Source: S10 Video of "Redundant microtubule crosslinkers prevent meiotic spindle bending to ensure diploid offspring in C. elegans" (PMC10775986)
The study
The authors film female meiotic divisions in utero, inside living, anaesthetised adult C. elegans hermaphrodites, and remove microtubule-associated proteins singly or in combination to test what each does in spindle structure and chromosome separation.

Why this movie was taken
It is the combined-depletion case for two proteins: ZYG-8, a doublecortin-family microtubule-binding protein, reduced with the temperature-sensitive allele zyg-8(or484), and SPD-1, the worm homolog of the microtubule bundling protein PRC1, depleted by feeding RNAi. The caption gives 25°C; the methods describe incubation at 25°C for 1.5 hours and filming at about 22°C. Green is GFP::Tubulin (spindle microtubules); red is mCherry::H2B (histone, chromosomes). One panel, a single focal plane on a spinning disk confocal with a 100x objective, focus adjusted by hand during filming. Image pairs were taken every 5 s according to the methods; no clock or scale bar is evident in the two frames seen. Pixel size is 46 or 65 nm depending on the camera, not stated for this file. Whether this is meiosis I or II is not stated.

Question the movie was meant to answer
How do spindle shape and length, and the distance between the chromosome sets, change over time when both proteins are reduced?

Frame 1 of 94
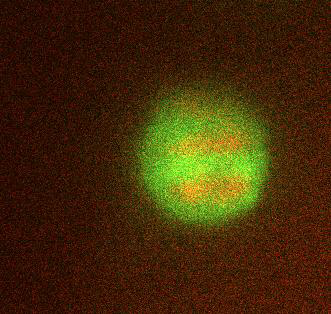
The oocyte is probably at or just after anaphase onset: mCherry::H2B marks two parallel rows, with GFP::Tubulin brightest in a lane between them and extending well beyond them. The spindle as a whole is nearly round rather than elongated. The rows look like two separated sets, but a control movie of the same study shows similar rows in a round spindle, with bright tubulin lanes running pole to pole between neighbouring chromosome pairs. Each row here is therefore more likely one or more partner pairs lying along the spindle axis.

C. elegans oocytes build this spindle without centrosomes. In normal divisions, known from other work, the spindle shortens at anaphase and microtubule density shifts from the poles to the region between the chromosomes, which then extends [PMC8225387]; these central microtubules probably push the sets apart [PMC5684144], so one can be discarded in a polar body. SPD-1/PRC1 crosslinks antiparallel microtubules, and ZYG-8 is needed for late spindle elongation in oocytes [PMC11398696]. Reducing both asks whether the central spindle still holds together and how fast and far it separates the chromosomes.

One frame cannot show whether partners are moving. Cytoplasmic background falls off on one side, so the oocyte's edge lies close to the spindle, and the rows point toward it, as expected of a spindle turned end-on. Meiosis I versus II remains open.

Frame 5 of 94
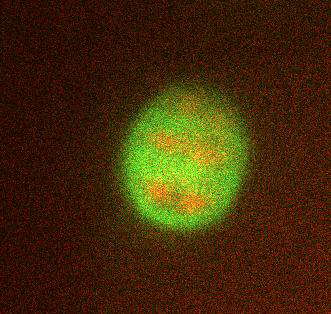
The oocyte is probably in early anaphase, with chromosome partners beginning to part along the rows. Over roughly 20 s each mCherry::H2B row resolves into two masses, whose centres end about a tenth farther apart than when first separable. Better focus probably helps to resolve them, so the movement is only suggested. The two rows also end slightly farther apart, but that spacing is between neighbouring pairs and says little about chromosome separation.

GFP::Tubulin remains dense on the outer faces of the masses, denser than between the partners, so polar microtubules have not yet been lost. The spindle keeps its width along the rows to within about 5%, so shortening is only just starting, if at all. The array stays cohesive despite the double depletion.

Both rows tilt together by about 20°, and the whole spindle shifts toward the nearby oocyte edge, so it moves as a unit. Cytoplasmic flow or movement of the oocyte or worm could cause this.

A faint H2B patch lies beside one row at the spindle's end. It is probably another chromosome group out of focus, since tubulin covers it too.

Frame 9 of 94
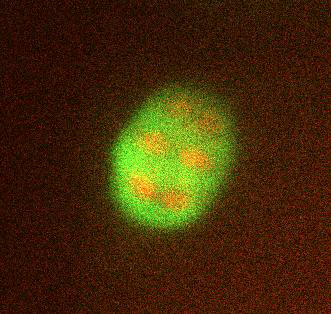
The oocyte is in early anaphase, with partners parting while the spindle starts to contract. Six discrete mCherry::H2B masses are now in view, as the faint patch beside one row resolves into a third pair roughly parallel to the other two and inside the tubulin. Three side-by-side pairs fit two facing sets of three, the arrangement a zyg-8(or484) movie of the same study shows before its spindle contracts. C. elegans has six chromosome pairs, so others must lie outside this plane.

Over roughly 20 s the partners of the middle pair move about a sixth farther apart and those of the brighter end pair only slightly. The distance between neighbouring pairs shrinks a little, which is packing within a set and not chromosome separation.

The spindle narrows by about a tenth along the presumed pole-to-pole axis, so the chromosomes come nearer its ends. GFP::Tubulin still lies thickly outside both sets, densest on the side facing the oocyte's edge, so the array stays cohesive with its polar microtubules despite both depletions. The masses probably sharpen through rotation or a focus shift, which could also add to the apparent parting.

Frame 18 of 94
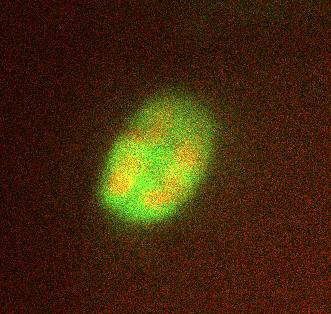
The oocyte continues early anaphase, with chromosomes separating across the short axis of the oval. Over roughly 45 s the middle two mCherry::H2B masses move about a sixth farther apart and the faint third pair also parts, while the brighter end pair gains little. By the end, H2B forms two bands along the long axis, with GFP::Tubulin now densest between them. These bands are probably the two chromosome sets, one lying along the side nearest the oocyte's edge.

The spindle also narrows by nearly a fifth across this pole-to-pole axis while its length along the bands hardly changes, leaving the chromosomes nearer its ends. That fits the normal early phase, in which the spindle shortens while chromosomes approach the poles; central-array elongation is not yet evident. The array still holds together despite reduced ZYG-8 and SPD-1.

Rotation could contribute by exposing the spindle side-on. The bands appear abruptly at the end as other masses fade, so a change of focal plane probably accounts for part of the rearrangement.

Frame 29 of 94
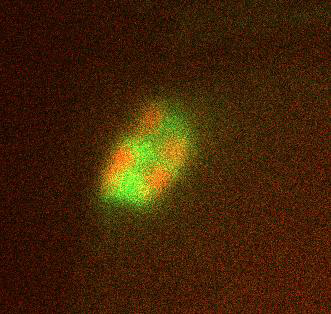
The oocyte is probably moving from the short-spindle phase of anaphase to the stage when polar microtubules are lost. Over about 55 s, GFP::Tubulin gradually recedes from the outer faces of the chromosome sets and from over the chromosomes themselves, yet stays bright between them. The mCherry::H2B masses now sit at the spindle's edge. Uniform bleaching would have dimmed the centre as well, so the loss looks selective, although a focus change could contribute.

The sets have not moved farther apart; their spacing is flat or slightly smaller while the whole array shrinks. Chromosomes therefore reach the edge largely because the spindle contracts around them, and outward pushing by central microtubules is not yet evident. The lasting central tubulin shows that microtubules survive there with both proteins reduced, but not whether they are properly bundled.

The two-band arrangement persists, supporting the bands as the two sets. The once-faint mass at one end sharpens and lines up with the band on the side of the oocyte's edge, so it probably belongs to that set.

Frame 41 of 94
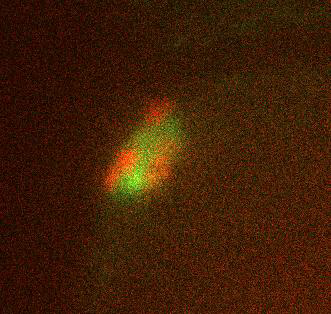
The spindle completes most of its polar microtubule loss but has still not begun to elongate. Over about 60 s, GFP::Tubulin disappears from the outer faces of the mCherry::H2B sets, leaving chromosomes flanking a narrower central array. Tubulin also dims between the sets, most at the end near the isolated mass, so bleaching or defocus probably adds to real microtubule loss.

The sets do not part; the gap between them shrinks by perhaps 15 to 20%, gradually. Chromosome separation by pushing is therefore absent so far, even though microtubules bridge the gap. In a zyg-8(or484) movie from the same study the sets also draw together by about a fifth at this stage, before elongating, so the shrinkage need not come from losing SPD-1 and does not predict failure. Weak resistance to compression could cause it, but tilting of the spindle would also foreshorten the gap.

Neighbouring masses within each set blend into more continuous bands midway through the interval, from closer packing or a better side-on view. The isolated mass stays in line with one band but apart from it, with little tubulin on it, and has no clear partner in this plane.

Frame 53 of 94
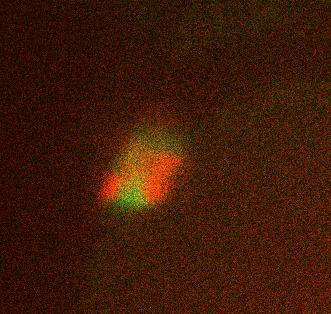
The oocyte still holds its two chromosome sets across a short central array, with no convincing anaphase B elongation. Over about 60 s, the gap between facing mCherry::H2B masses at the tubulin-rich end stays nearly flat, perhaps widening slightly late. The contraction seen earlier has therefore stopped, but sustained pushing has not replaced it.

GFP::Tubulin dims further and stays brightest at that one end, between the sets. Some bridging microtubules thus persist with ZYG-8 and SPD-1 reduced, though bleaching prevents judging how much polymer is lost. An array that survives but lengthens poorly would fit weak sliding or too little stable polymer; the movie cannot separate these.

One set ends as a broad, continuous band while the other shrinks to a compact mass beside faint H2B haze. Most of this switch happens abruptly late in the interval, too fast for chromosome loss, so tilting or refocusing probably explains it. The isolated mass fades more gradually and is nearly gone, probably leaving the focal plane, so its fate is unknown.

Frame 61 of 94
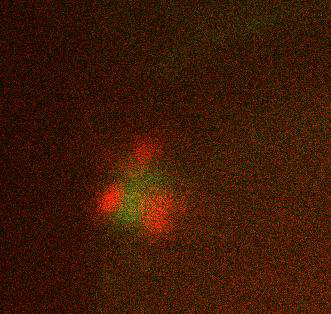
The oocyte may be starting to separate its chromosome sets. Over about 40 s, the centres of the compact mCherry::H2B mass and the set facing it move roughly a quarter farther apart, continuing the late widening of the last interval. The clear gap between them widens only slightly, and part of the shift comes from the opposite set losing its far end and rounding up, so this is a weak first sign of anaphase B elongation.

The H2B haze beside the compact mass gradually resolves into a distinct third mass. It is probably part of the compact mass's set: both lie against the oocyte's edge, faint H2B links them, and GFP::Tubulin lies between both and the opposite set, which sits further into the cytoplasm. It also occupies the isolated mass's place in that row, so it may be that mass returning to focus. Rotation or refocusing probably explains much of the new layout.

GFP::Tubulin grows dimmer and less concentrated at its formerly bright end. The opposite set dims over the same seconds, so defocus probably accounts for much of this, with microtubule loss or bleaching possible. With ZYG-8 and SPD-1 reduced, a residual array still bridges the sets.

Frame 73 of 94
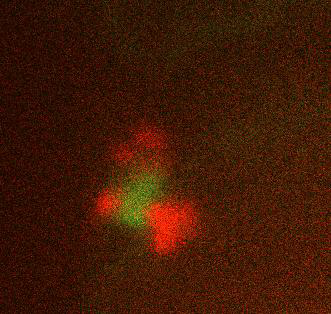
The oocyte is now probably in anaphase B, as the chromosome sets keep moving apart. Over about 60 s, the compact mCherry::H2B mass and the opposite set separate gradually, their centres ending roughly a quarter to a third farther apart. The gap between their facing edges also widens, so the opposite set's apparent growth is not the whole explanation. The third mass also ends farther from that set, though haze changes its outline and makes its path unreliable.

GFP::Tubulin brightens and consolidates between the masses, mainly after an abrupt change of focus early in the interval, so it had been dim partly because it was out of focus. A cohesive central array therefore survives with ZYG-8 and SPD-1 reduced, and residual sliding or microtubule growth could be pushing the sets apart. The array itself does not lengthen visibly. Tilting toward side-on could produce some of the widening, although the rise continues through several focus changes. The third mass spreads into an arc with a fainter companion along the oocyte's edge, probably chromosomes of the compact mass's set entering focus.

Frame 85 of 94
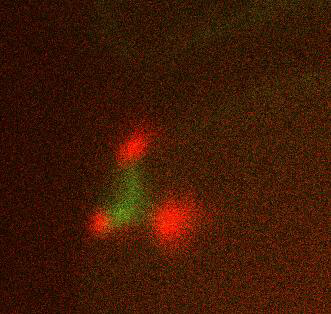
The chromosome sets continue to part, but more slowly, while the central array narrows into a column. Over about 60 s, the centres of the compact mCherry::H2B mass and the large set move a further tenth or so apart, and the clear gap between them widens more, partly because the large set rounds up and the compact mass shrinks.

GFP::Tubulin draws in from a broad patch to a slimmer strand ending at the third mass, with its brightest part beside the compact mass. The strand is no longer than before, so the sets separate without a visible lengthening of the array, and little tubulin remains next to the large set. That could reflect poor coupling or bending with ZYG-8 and SPD-1 reduced, or simply microtubules lying outside this plane.

The third mass condenses from diffuse patches early, probably largely through refocusing, and ends farther from the compact mass. Both lie against the oocyte's edge while the large set lies in the cytoplasm, which favours one spread-out cortical set facing one inner set. Tubulin running between the two edge masses leaves a tripolar array possible; fixed zyg-8(or484) spindles often have three or more pole clusters [PMC11398696].

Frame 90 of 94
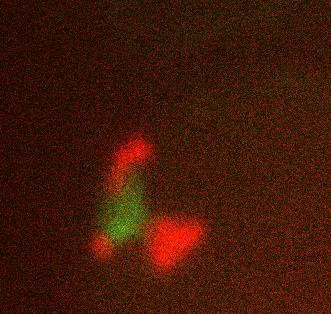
The central array still holds the chromosome groups together, and separation has largely stalled on one side. Over about 25 s, the compact mCherry::H2B mass and the large set keep the same spacing. The third mass's far end moves a little more than a tenth farther from the large set, while its near end stretches back along the array's flank toward the compact mass, so that gap narrows slightly.

GFP::Tubulin widens again from a slim column and now borders the large set, which weakens the case for a tripolar array. The stretched third mass and the compact mass probably form one curved set along the oocyte's edge, facing the large inner set across the microtubules. A zyg-8(or484) movie of the same study shows a similar layout, with an arc of chromosomes at the edge and a packed inner set.

The large set also turns from a blurred disc into a sharp-edged wedge, probably several packed chromosomes coming into focus. Most of this reshaping happens in the first 15 s and is probably partly rotation or refocusing, which could also hinge the third mass away. Microtubules persist with ZYG-8 and SPD-1 reduced, without lengthening further here.

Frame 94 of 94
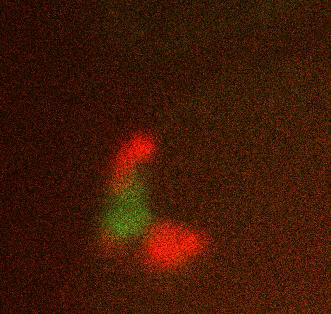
The oocyte ends the movie with its chromosome groups still joined by a short central array. Over about 20 s, the third mCherry::H2B mass and the large set end slightly farther apart, by well under a tenth, while the compact mass keeps its distance from the large set as long as it can be followed. GFP::Tubulin still reaches from the third mass toward the large set, rounding slightly where it abuts it, and does not visibly lengthen.

The compact mass dims step by step until only haze remains, while the large set changes from a notched wedge to a rounded oval. The chromosomes have probably tilted or drifted out of focus, since chromatin would not disperse this quickly.

Across roughly eight minutes, the oocyte lost polar tubulin, drew its sets together, and then moved them apart: compact mass and large set roughly doubled their spacing before levelling off. So anaphase B separation probably occurred with ZYG-8 and SPD-1 reduced, but late, to a modest extent and without a visibly longer tubulin array. Control and zyg-8(or484) movies of the same study show larger relative gains and tubulin that stretches between the sets. Spindle tilt and one oocyte prevent a firm conclusion.

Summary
The acentrosomal oocyte spindle normally shortens, moves chromosomes toward its poles, loses polar microtubules and then elongates its central array to push the sets apart (known from other work). At 0 s, GFP::Tubulin surrounds rows of mCherry::H2B masses in a nearly round spindle close to the oocyte's edge. Over the first 85 s (to frame 18) partner chromosomes part while the spindle narrows along its pole-to-pole axis and settles against that edge, leaving two chromosome bands. From about 85 to 200 s (frame 41), tubulin recedes from the outer chromosome faces but persists between the sets, which draw closer. They stay close until about 250 s. From about 260 to 420 s (frames 53 to 85) the compact edge mass and the large inner set move apart steadily, roughly doubling their spacing, then level off. At 465 s a compact array still lies between an arc of chromosomes at the oocyte's edge and the large inner set. Microtubules thus persist with ZYG-8 and SPD-1 reduced and anaphase B separation probably occurs, though the tubulin array itself does not visibly lengthen. Times assume 5 s per frame; tilt and refocusing obscure some of the geometry.

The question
The movie answers partly. Spindle shape changes from round (frame 1) to oval (frame 18) to a small central array flanked by chromosomes (frames 53 to 94). The tubulin width along the pole-to-pole axis falls by about half between frames 1 and 29, continues to fall to frame 41, and the later array keeps a similar length. Chromosome spacing rises slightly, then shrinks by roughly a quarter from about frame 22 to frames 43 to 49. The distance between the compact mass and the large set then roughly doubles by frames 85 to 87 and plateaus; the third mass moves away from the large set as well. For comparison, set spacing rises about 2.7-fold from its minimum in a zyg-8(or484) movie and about 2.8-fold in a control movie of the same study, so elongation here is probably reduced rather than absent. Set identity, tilt, the lack of a scale and single examples prevent a reliable rate or assigning the difference to either protein.

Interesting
1. Chromosomes form three groups around one array (frames 73 and 85). Two of them lie against the oocyte's edge and the third lies inside, and frame 90 shows one edge group as an arc, so one curved outer set facing one inner set is likelier than a third pole. Confidence is moderate to low, since fixed zyg-8(or484) spindles often have extra pole clusters [PMC11398696]. Fast z-stacks with a pole marker would decide.

2. The sets separate while the tubulin array stays short and shows little signal beside the inner set (frames 79 to 85). Weakly coupled, bent or out-of-plane microtubules could explain it. Confidence is moderate that the separation is real, low on the cause. Photomarking tubulin to measure sliding, measuring remaining ZYG-8 and SPD-1, and removing candidates such as kinesins or CLASP would test this.

3. One H2B mass stays apart from its neighbours with little tubulin on it, then fades (frames 41 to 53), and a mass reappears in the same place in the edge row (frames 56 to 61). It is probably an outlying part of that set leaving and re-entering focus, though poor attachment is possible. Confidence is low. Following individual chromosomes in 3D with a kinetochore marker, through polar body formation, would show its fate.

